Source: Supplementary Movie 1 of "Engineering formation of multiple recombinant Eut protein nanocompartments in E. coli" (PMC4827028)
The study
The authors express shell proteins of the Salmonella enterica LT2 ethanolamine utilization (Eut) bacterial microcompartment in E. coli, together with other proteins from the eut operon, and test how these affect compartment assembly.

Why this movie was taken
It is a time-lapse of living E. coli C2566 cells expressing the five shell proteins EutS, M, N, L and K plus the cupin domain protein EutQ. The cells also make EGFP (green) fused to EutC1-19, a short peptide that targets cargo into the compartments; the authors use discrete green spots as a readout of compartments. Cells were held in mounting oil and imaged with a 100x objective; images were 2D deconvolved to remove out-of-focus light. Single fluorescence panel; two green arrows are drawn on the frames, and the paper does not explain them. Frame interval and scale are not given.

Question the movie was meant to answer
How is the tagged EGFP distributed in these cells, and does its position change over time?

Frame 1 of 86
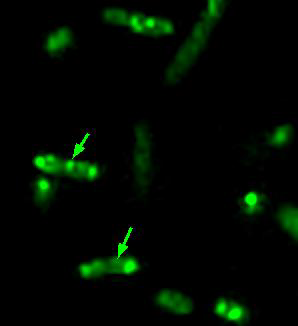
These E. coli have been given part of a Salmonella organelle. In Salmonella, Eut shell proteins tile into a polyhedral coat around the ethanolamine-degrading enzymes, which is thought to confine the toxic, volatile intermediate acetaldehyde. Here the cells make the five shell proteins plus EutQ, a cupin protein encoded in the same operon, and EGFP carrying the EutC1-19 targeting peptide as cargo. Free EGFP would spread through the cytoplasm, so a discrete focus means the cargo has concentrated, presumably in or on shell assemblies. The movie asks where those foci sit and whether they move.

At the start, the cargo is split between foci and a dispersed cytoplasmic pool, in proportions that differ from cell to cell. In the upper arrowed rod, or abutting pair, foci sit at both outer ends and beside the dim central junction, the one the arrow marks. The lower arrowed cell has a strong focus at one pole, a weaker one at the other and diffuse signal between. Some long cells are dim and lack clear foci, perhaps from lower expression or being out of focus.

Polar placement probably reflects exclusion by the nucleoid, which would also push protein aggregates there, so position alone does not prove a closed compartment. Native compartments, roughly 100 nm across, are below optical resolution, so one focus could hold several.

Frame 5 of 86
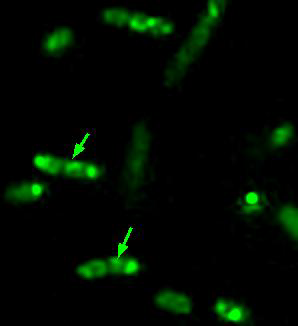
The brightest cargo foci keep their places while dimmer signal shifts around them, as expected if large assemblies are confined and smaller ones, or free EGFP, still diffuse. The unmarked cell beneath the upper arrowed rod is the best test. It swings and tips until its body lies extended away from the neighbouring rod, yet its focus stays at the same end. The whole cell has moved, probably by Brownian motion or loose attachment, and has carried its polar cargo with it.

In the upper arrowed rod, both outer foci persist, but the compact signal beside the junction spreads into a broader patch reaching into that half. This could be a small assembly moving locally, or the cell rolling or shifting focus. The lower arrowed cell keeps its strong polar focus while signal in the opposite half rearranges around a dimmer centre, possibly nucleoid. A dim gap now separates the halves, perhaps a division site, though a membrane marker would be needed to tell.

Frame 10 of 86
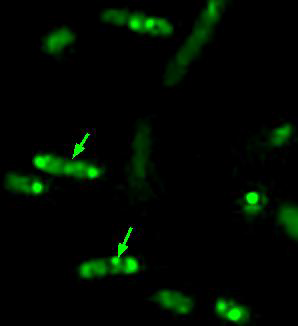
In the lower arrowed cell, cargo becomes concentrated at a new site. A faint patch on the cell's flank, beside the dim gap and under the arrow tip, tightens into a compact focus over the first few frames and then holds its place. The strong polar focus persists throughout, so it has not simply moved there. A small assembly probably diffused into the focal plane or settled at this edge. EGFP gathering onto a shell assembly already there is also possible, but one plane cannot separate these, and neither shows that a compartment was built.

In the upper arrowed rod, the outer foci stay put while the signal beside the junction shifts repeatedly between a patch, a streak and small spots, with no net direction. This fits small, mobile assemblies jostling in the cytoplasm.

The unmarked cell below rocks back and forth about its focus-bearing end, so that pole is probably attached, and its fixed focus is a weaker test of confinement than I suggested.

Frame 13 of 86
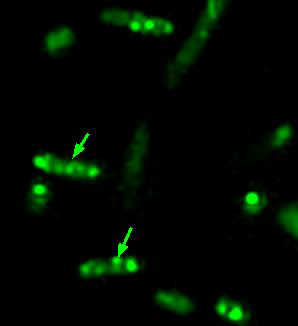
The large cargo foci stay at their sites while fainter signal keeps rearranging. In the lower arrowed cell, the flank focus dims briefly and recovers in the same place beside the persistent polar focus. That fits an assembly held locally, perhaps by crowding, the nucleoid edge or the envelope, although the movie does not show what holds it.

In the upper arrowed rod, both outer foci persist as the interior changes from a patch to a fairly even band and then to a row of small spots. In other E. coli work, free EGFP crosses a cell in about a second or less, so it should even out rather than form shifting patches as I suggested earlier. Small assemblies are likelier, but deconvolution can also make dim signal grainy.

The unmarked cell below pivots about its focus-bearing pole, its far end dimming and its outline foreshortening as it probably tips out of focus. This strengthens the case for attachment at that pole.

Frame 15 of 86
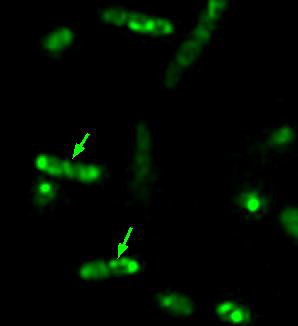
Only part of the last frame shows a real change in the cargo. Up to frame 14 the lower arrowed cell holds both its flank focus and its strong polar focus, which favours local confinement there. The upper rod's interior smooths from a row of spots into a fairly even band between its two outer foci, and the unmarked cell swings its body out around its focus-bearing end. In frame 15, both arrowed cells and most other cells are an exact duplicate of an image from another point in the file. Their abrupt rearrangement is therefore a file fault and says nothing about cargo movement.

The long filament, the two-focus rod beside it and one short cell are not part of that duplicate. The filament, nearly even one frame earlier, now appears as segments divided by dim gaps, with a bright rim around a dim centre in one of them, while the two foci in the rod beside it blur into a short streak. A small focus shift could do both. The gaps may be division sites and the dim centre could be nucleoid that excludes larger assemblies, but deconvolution can also create rims.

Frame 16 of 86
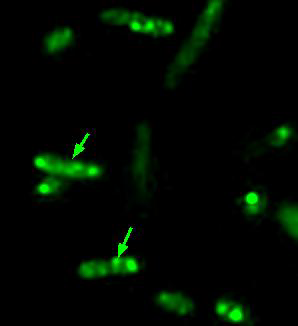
The strongest foci outlast another rearrangement of the dimmer cargo, so the stable polar pool remains distinct from the changeable interior signal. In the long filament, the segments and the rimmed dim centre vanish within one frame, leaving nearly continuous signal. Septa would not disappear like that, so I was wrong to suggest those gaps as division sites; a brief focus shift or deconvolution is likelier.

The arrowed cells are best compared with frame 14, because frame 15 shows a duplicated image of them. In the upper rod, signal still runs through the junction while both outer foci persist, which makes one undivided cell more plausible than an abutting pair, although blur could bridge two cells. The lower arrowed cell keeps its polar focus and its dim gap, and its compact flank focus has softened into a broader patch under the arrow, perhaps through cell roll or local movement of small assemblies.

The unmarked cell has swung its body right round to the upper rod's side about the same focus-bearing end, again consistent with attachment there.

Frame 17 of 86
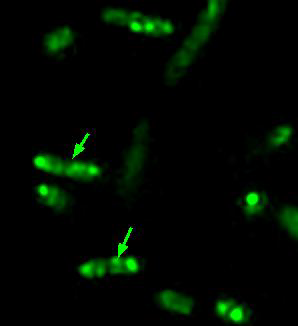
Whole cells and their dimmer cargo move again while the strongest foci stay put. The unmarked cell swings away from the upper arrowed rod, exposing more of its body, yet its focus remains at the pivoting pole. The faint long cell nearby also tilts while most neighbours hold still, so these cells are moving individually, probably by Brownian motion or slight flow in the oil, rather than by stage drift.

In the upper arrowed rod, a dim band returns at the junction between two persistent outer foci. Its return at the same site makes a real boundary or constriction plausible again, so I leaned too far toward one undivided cell. In the lower arrowed cell, the gap and strong polar focus persist, the opposite pole sharpens, and the patch under the arrow fades somewhat.

Not every focus is stable: in the upper of the two small cells on the far side of the field, a compact spot gives way to elongated bands. Cell roll or defocus could do this as readily as cargo movement.

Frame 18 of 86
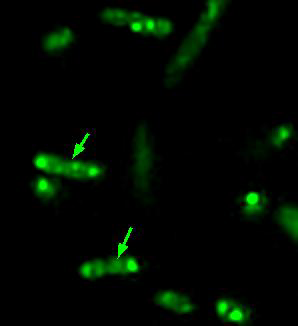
The brightest cargo assemblies stay in place while weaker ones change or come and go, so only the strong foci look stably confined. In the upper far-side small cell, the bands condense back into one main spot. A reversal this quick argues against the cargo having dispersed and reassembled, and favours cell roll, defocus or movement of an existing assembly.

In the upper arrowed rod, the broad patch beside the junction resolves into a small spot near the arrow between the unchanged outer foci, and the dim band largely fills in. The lower arrowed cell keeps its strong polar focus, but the flank patch fades and its gap also partly fills. A closed septum would not come and go like this, so neither dim band is good evidence of division.

The unmarked cell foreshortens around its still-bright polar focus, probably tipping its far end out of the focal plane.

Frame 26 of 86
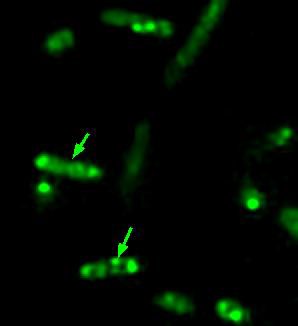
The flank assembly in the lower arrowed cell probably never came apart. Its focus is missing at first, returns at the same site within about three frames and then holds under the arrow through the last frame, while the strong polar focus persists. The dim gap beside it sharpens again at about the same time. Cell roll or a small focus shift could hide and reveal both together, though a mobile assembly revisiting a preferred site is also possible. Either way, the site recurs, so local confinement there looks more likely than chance.

In the upper arrowed rod, by contrast, the signal near the junction rounds into a spot, smears, tightens and broadens again, between steady outer foci.

The lower far-side small cell swings its dim body from one side of its bright focus to the other while the focus shifts only slightly. Like the unmarked cell beside the upper rod, it is probably standing on or tethered near the pole that holds the cargo, so its steady focus partly reflects attachment of the cell.

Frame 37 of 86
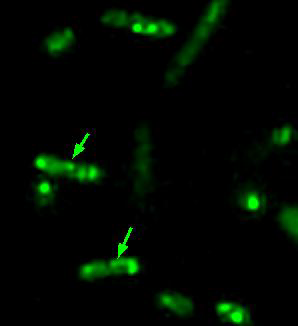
The weaker assemblies near both arrows seem to fluctuate around preferred sites, without travelling steadily. In the lower arrowed cell, the flank focus weakens, sharpens again at the same spot, then gives way to an arc running to the pole, where the strong focus stretches across the cell end. Cell roll could produce this by bringing cargo along the curved envelope into view, as could real local movement; the frames so far cannot tell either from a merging of flank cargo with the polar focus.

In the upper arrowed rod, a compact spot appears beside the junction, fades and returns twice, ending under the arrow, while both outer foci persist. This suggests a small assembly lingering near mid-cell, although its identity cannot be tracked through the fades.

The two strong foci in the rod beside the filament stay close to their original spacing, but the one nearer the filament has crossed the rod's midline since the start, by roughly a quarter to a third of the cell's width. The rod's axis has not turned, so either the cell is slowly rolling about its length or this assembly is drifting sideways in the cytoplasm.

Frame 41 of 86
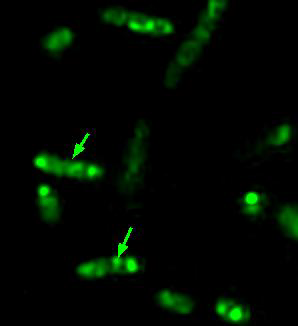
The cargo mostly holds its places through frame 40, and the large apparent change at frame 41 did not happen then. In the lower arrowed cell, the flank arc closes into a rim around a dim centre beside the persistent polar focus, as it would if cargo lay around something that excludes it, perhaps nucleoid, though deconvolution can exaggerate rims. In the upper rod, the spot near the arrow lingers while two bands in the far half hold and then blend into one broad patch, so the far outer focus is no longer compact. The unmarked cell stays foreshortened around its polar focus, and the two foci in the rod beside the filament stay distinct.

Frame 41 is out of sequence. Its arrowed cells match those around frames 14 and 17, its segmented filament and blurred two-focus rod are the very image seen at frame 15, and the whole field jumps back to its earlier brightness. The segmented pattern has therefore not returned, the unmarked cell has not swung out again, and the compact focus under the lower arrow belongs to the earlier moment.

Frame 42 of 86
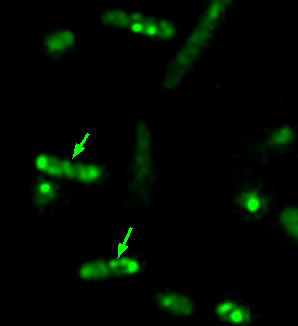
The cargo is nearly unchanged once the out-of-sequence frame 41 is set aside; the abrupt reversal in the last step is the file returning to its proper order. Compared with frame 40, the upper arrowed rod keeps its near polar focus, its streak near the arrow and its broad far-pole patch. The unmarked cell remains foreshortened around its polar focus, and the rod beside the filament keeps its two separate foci.

In the lower arrowed cell, the rim opens into an arc from the flank to the strong polar focus, with a small spot now standing out beside the dim gap. The arc, the rim and the arc again, always with the polar focus distinct at one end, fit a fluctuating arrangement better than progressive merger. The similar arc at frame 15 is no independent support, because that part of frame 15 is a copy of this image.

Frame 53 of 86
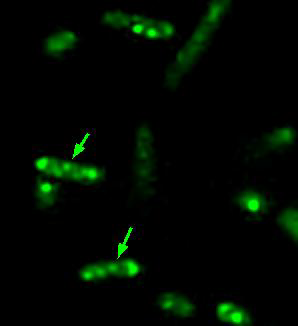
The strong outer focus in the far half of the upper arrowed rod probably includes more than one cargo assembly. After blurring earlier, it sharpens into a bright spot at the pole with a dimmer one just inside. The pair lasts several frames, then blends back toward one main polar focus with fainter signal beside it. Two assemblies jostling or changing depth could do this, and the brief pairing does not show that one assembly divided. Near mid-cell, a spot stretches into a streak along the arrowed flank and tightens again under the arrow, while the opposite polar focus stays put, so the signal lingers locally.

In the lower arrowed cell, the strong polar cargo broadens across its cap but never leaves. The other half is less settled: its polar spot fades into a rim around a dim centre, then signal regroups into a polar focus and inner spots. Meanwhile, the two strong foci in the rod beside the filament keep their spacing along the cell, yet the one nearer the filament has moved further toward the flank it faces across the midline from where it began. This is slow, one-way sideways displacement, which a gradual roll of the rod explains as well as drift of the assembly, so these foci are steadier along the cell than across it.

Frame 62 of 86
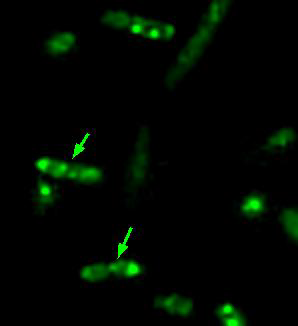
The largest cargo assemblies are not all equally stable. In the upper arrowed rod, the near polar focus holds throughout, but the far one bends into a hook, breaks into small spots and bands, and ends as a smooth patch. I was therefore too generous in calling both outer foci persistent. The far pole probably holds several smaller, loosely packed assemblies changing position or depth, and nothing shows that one compartment came apart. Near the arrow, the spot disperses and a compact one re-forms slightly inside the near half.

In the lower arrowed cell, the cap-like polar signal tightens into a round focus and stays there, while the flank signal lingers beside the gap. The opposite half fades to a rim around a dim centre, possibly nucleoid.

In the last step, the small two-focus cell at the field's edge turns, and both foci turn with it, which favours cargo carried passively by the cell over transport within it. Cells across the whole field also dim by about a tenth or slightly more in this same step, too uniformly to be cargo leaving its assemblies; illumination or focus is likelier, so the final smoothing of faint signal should not be read as dispersal.

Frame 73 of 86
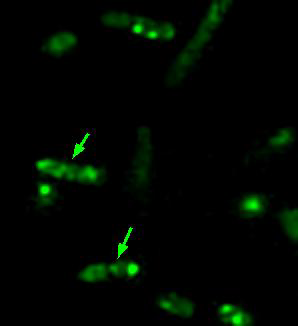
Cargo at both poles of the upper arrowed rod now behaves as a loose, changeable cluster. The far-pole signal gathers, opens into a horseshoe, then tightens into a spot just inside the pole. The near-pole focus stretches, rounds up and stretches again, so I was wrong to treat that one as a single steady assembly. Several small assemblies jostling in the polar cytoplasm could do this, though a slight roll of the cell could too. The interior alternates between zigzag bands and smooth signal, with no net transport.

In the lower arrowed cell the strong polar focus stays compact, and the flank signal condenses again beside the gap, across a dim centre: the same recurring site.

The small cell at the edge swings back within two frames, its foci returning with it, and then holds still, so its turn was brief rocking that carried the cargo along. In the rod near the filament, the two foci end slightly closer together, so even large assemblies may have some local freedom unless the rod tilted. After a short recovery the whole field dims steadily, probably through photobleaching, with focus a possible contributor; this does not show that cargo is being lost.

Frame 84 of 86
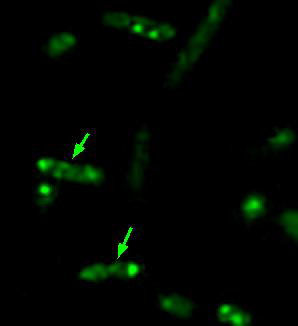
The cargo in the upper arrowed rod becomes somewhat steadier, with no net transport, although fading makes faint movement harder to see. Its near-pole signal, stretched at first, rounds into a compact focus and stays that way at the end of the interval. Two small spots on opposite flanks of the interior, one near the arrow, hold roughly the same staggered positions through most of the interval before the arrow-side one smears. So some interior assemblies can linger, perhaps pressed between nucleoid and envelope, and my picture of an interior that only alternates between bands and smooth signal was too restless. The far-pole signal still broadens and tightens, as expected of a loose cluster.

In the lower arrowed cell, the strong polar focus persists while the flank signal lingers beside the gap, then softens into a streak reaching across it.

The two foci in the rod near the filament end slightly farther apart again, so their earlier approach was probably jitter or tilt. The two-focus cell at the edge keeps its orientation, and its foci keep theirs. All cells fade further, with a shallow dip and partial recovery near the end of the interval, so bleaching is probably overlaid with a brief illumination or focus change.

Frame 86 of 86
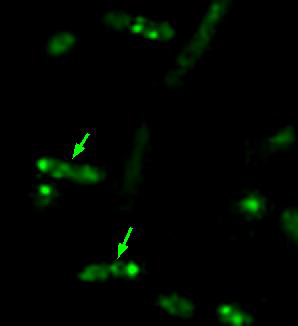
The cargo ends the movie with strong foci still confined and weaker assemblies fluctuating around preferred sites, but in much dimmer cells. In the lower arrowed cell, the streak across the gap condenses again into a flank spot, then into a rim around a dim centre, while the strong polar focus stays put. This is the recurring state seen before, perhaps assemblies lying around nucleoid, though deconvolution can exaggerate such rims.

In the upper arrowed rod, the arrow-side interior spot sharpens again opposite its staggered partner before both soften, so its earlier smearing was probably blur or brief movement, not loss. The near-pole focus elongates and rounds up within two steps, so I was too quick to call it settled.

The rod near the filament keeps its two foci at similar spacing, with the one nearer the filament still displaced to the flank opposite its starting side. Apart from that sideways shift, the tagged EGFP makes local, reversible movements without visible directed transport along cells. Cells now give roughly 55 to 80 percent of their early signal, so late softening is partly bleaching. The movie cannot show whether the foci are closed compartments or shell-associated aggregates.

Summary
In Salmonella, Eut shell proteins enclose ethanolamine-degrading enzymes. Here, E. coli makes five shell proteins and EutQ, while EutC1-19 takes EGFP as cargo to the assemblies; untargeted EGFP would spread through the cytoplasm. No frame interval is given, so times are frame numbers.

At frame 1, cargo is divided between bright foci, often polar, and dimmer dispersed signal. The lower arrowed cell keeps its strong polar focus to frame 86. Its flank signal beside a dim gap appears by frame 10, vanishes and returns by frame 26, then alternates between spot, arc, streak and rim. In the upper arrowed rod, mid-cell spots come and go; one outer end loses its compact focus by frame 62, and the other stretches and rounds up. In the rod beside the filament, one strong focus moves slowly across the cell, from one side of the midline to the other, by about frame 60.

Some cells rock or turn, carrying their foci. The sudden changes around frames 15 and 41 are mostly a file fault: most of frame 15 duplicates frame 42, and frame 41 shows a moment near frames 14–17. Field-wide dimming, mostly after frame 60, is probably bleaching. Large assemblies are probably confined by crowding and nucleoid exclusion, while smaller ones jostle. No cell visibly divides.

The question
The movie answers partly. Tagged EGFP is uneven: several cells have one or more bright foci, often at poles, over dimmer signal, whereas some long cells lack a dominant focus (frames 1, 26, 53, 86). In earlier work with these five shell proteins without EutQ, foci numbered one or two per cell, near the poles [PMC3299773]; this movie has no such side-by-side control. The position of the cargo does change, mostly locally and reversibly. Strong foci mostly hold their places, as in the lower arrowed cell throughout, while weaker signal shifts around preferred sites (frames 10, 26, 42, 86). The one sustained shift runs across a rod, not along it, and could be the rod rolling. I saw no directed transport along cells. Cell rocking, rolling, focus, bleaching and deconvolution obscure how much movement is intracellular. Without an interval or scale, speed cannot be measured, and the foci cannot be identified as closed compartments.

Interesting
1. Flank signal in the lower arrowed cell repeatedly returns beside the gap, sometimes as a rim around a dim centre (frames 26, 39, 86). The nucleoid may press assemblies against the envelope. Recurrence is fairly clear, the cause uncertain. Label DNA and membrane, image in 3D, and compare with unprocessed images.

2. In the rod beside the filament, two bright foci stay in one part while the other end remains dim and mostly diffuse (frames 1, 26, 53, 86). The focus nearer the filament shifts sideways by about two-fifths of the cell's width while the rod's axis keeps its angle. Large assemblies may be inherited unequally, or two cells may abut. The asymmetry and the shift are clear; inheritance is a guess, and roll cannot be told from drift. Use a membrane marker, a fixed fiducial and 3D imaging, and follow lineages through division.

3. The longest cells are dim without a dominant focus, while several short cells have bright ones. Assembly may require a threshold expression level, and shell proteins might disturb division. Confidence is low: few cells, and depth affects brightness. Titrate induction, measure cell length, shell protein and foci, and include EGFP-only and untagged-EGFP controls.

